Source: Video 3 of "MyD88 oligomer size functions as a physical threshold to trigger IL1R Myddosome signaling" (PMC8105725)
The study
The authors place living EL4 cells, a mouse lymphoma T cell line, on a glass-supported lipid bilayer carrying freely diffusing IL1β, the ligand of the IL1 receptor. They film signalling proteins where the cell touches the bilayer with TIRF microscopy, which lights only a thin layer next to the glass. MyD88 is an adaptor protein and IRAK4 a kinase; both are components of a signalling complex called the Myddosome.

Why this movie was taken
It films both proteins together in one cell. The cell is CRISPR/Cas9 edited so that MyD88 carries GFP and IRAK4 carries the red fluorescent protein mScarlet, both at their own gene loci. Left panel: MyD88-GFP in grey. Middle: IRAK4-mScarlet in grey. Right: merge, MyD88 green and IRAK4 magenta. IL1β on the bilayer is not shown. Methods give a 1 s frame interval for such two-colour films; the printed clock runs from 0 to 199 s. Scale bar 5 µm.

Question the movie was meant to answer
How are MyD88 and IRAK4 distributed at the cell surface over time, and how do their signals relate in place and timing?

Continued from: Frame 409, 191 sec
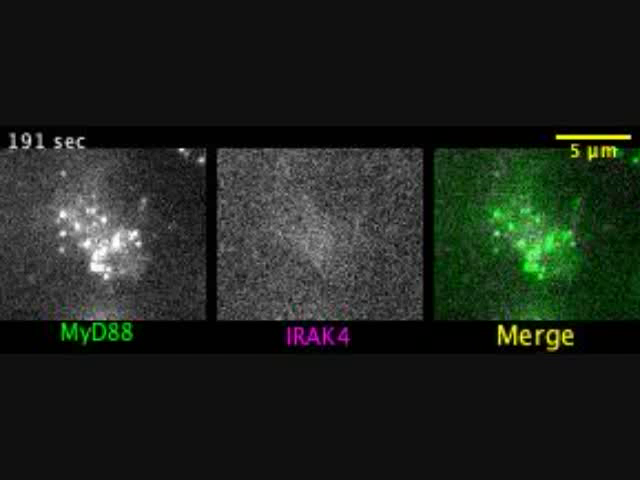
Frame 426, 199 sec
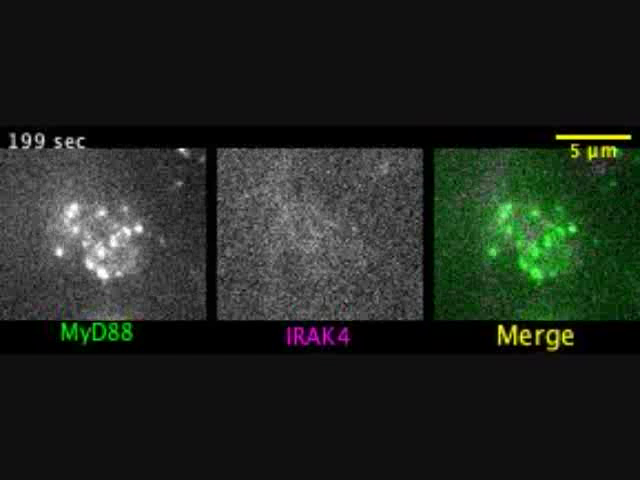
The cell ends the movie with many lasting MyD88 assemblies, and IRAK4 still makes a brief visit to one of them. Along the lobe's inner border, clustered MyD88 resolves by 194 to 195 s into a row of puncta whose outer tip is bright. A distinct IRAK4 spot coincides with that tip at 196 s, faintly preceded at 195 s and still faint at 197 s, then near the noise while the MyD88 punctum persists to 199 s. This fits short-lived kinase binding to an existing oligomer, and lasting over neighbouring seconds on the same punctum makes a passing particle less likely. It also shows that mScarlet is not fully bleached, though weaker binding could be hidden.

By 199 s, other MyD88 puncta outline the lobe's lower edge, and those nearest the opposite contact gather into a bright pair. Membrane or cortical movement probably repositions them. Across this movie, MyD88 clusters usually precede and outlast visible IRAK4, which occupies only a changing subset; loss of signal alone cannot separate kinase release from bleaching.

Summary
IL1β on the bilayer is expected, from other work, to bring receptor TIR domains together so that MyD88 oligomerises and its death domains recruit IRAK4. At first contact (0 s) one punctum held both proteins, though most of that IRAK4 signal was lost by 3 s and returned only in flickers to about 13 s. MyD88 then assembled at new sites: two puncta by 3 s, and the largest cluster around 19 to 23 s. IRAK4 appeared there later, at 12 s and 24 s respectively, and by 36 to 38 s sat on two spots within the largest cluster. From 28 to about 60 s it stayed for seconds to tens of seconds on selected MyD88 sites, most steadily in the opposite patch.

The cell gathered its assemblies into a knot by 69 s and joined the two main clusters by 80 s. They separated into distinct puncta by 106 to 110 s, so this was mostly close packing. New MyD88 appeared in a lobe by 118 s, and one punctum there gained IRAK4 at 123 s. Weaker recruitment continued late (164 to 170 s; 174 to 183 s; 196 s). By 199 s many MyD88 assemblies remained, without distinct IRAK4.

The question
MyD88 and IRAK4 concentrate in shared puncta at the contact, but IRAK4 occupies only a changing subset: roughly one detected MyD88 punctum in five during the first minute, about one in twenty to one in fifteen at 100 to 140 s, and only a few per cent or less later, against about 1% or less at matched positions without MyD88. Where order is visible, MyD88 usually comes first and IRAK4 follows within seconds (3 then 12 s; 19 to 20 then 24 s; 119 then 123 s) or later (between the footholds, 16 s, then briefly at 27 s and from 31 to 36 s). MyD88 generally outlasts visible IRAK4: the lobe punctum loses its clear IRAK4 after 131 s but keeps MyD88 beyond 151 s.

The movie answers clearly for shared location and partly for timing. The 38 s frame shows selective coincidence best; 69 and 135 s show bright MyD88 with little IRAK4. Haze, noise and mScarlet bleaching limit IRAK4 dwell times. Diffuse IRAK4 falls about fourfold relative to diffuse MyD88 over the movie, as bleaching would predict, although rising MyD88 haze contributes. So 199 s cannot prove kinase release. One cell also cannot give a typical delay.

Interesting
First, IRAK4 fades and returns on persistent MyD88. At the opposite patch it stays for most of 39 to 58 s with short dips at 45 and 53 to 54 s; at the second foothold it is present for most of 12 to 22 s, lost at 23 to 25 s and back at 26 s. Complexes may exchange kinase rather than load it once. I am fairly confident in the dips, less so in exchange, because neighbours move, few molecules are involved and fluorophores can blink. Later work in EL4 cells also sorts MyD88–IRAK4 pairings into lifetimes below and above 30 s (PMC13687090). Single-molecule imaging of sparsely labelled HaloTag-IRAK4, or photobleaching recovery, would test exchange.

Second, brightness matters but is not enough. Before 60 s, dim MyD88 puncta almost never carry IRAK4 (0 to 3% of the dimmer half), while about a third of the brightest quarter do. Yet the first punctum stays among the brightest from 18 to about 60 s without clear IRAK4. A minimum MyD88 oligomer size may be needed, with chance or another step deciding which large assemblies load; a bright spot may also be several small oligomers. The trend is clear, though the brightest MyD88 is saturated on display; the cause is a guess. Calibrated molecule counts with super-resolution, in cells carrying MyD88 oligomerisation mutants, could separate these.

Third, assemblies converge but stay separate (69 to 110 s). In other EL4 cells Myddosomes coalesce into multi-complex clusters, some of which split again, and barriers that block clustering reduce NF-κB activation (PMC10561168). The approach at about 0.1 µm/s matches cortical actin flow in another T cell line (PMC2912367), but the first punctum's early run of up to 0.7 µm/s is too fast for it. The movement is clear, its driver unproven. Imaging actin alongside MyD88, then perturbing it with latrunculin or a myosin inhibitor, would test this.

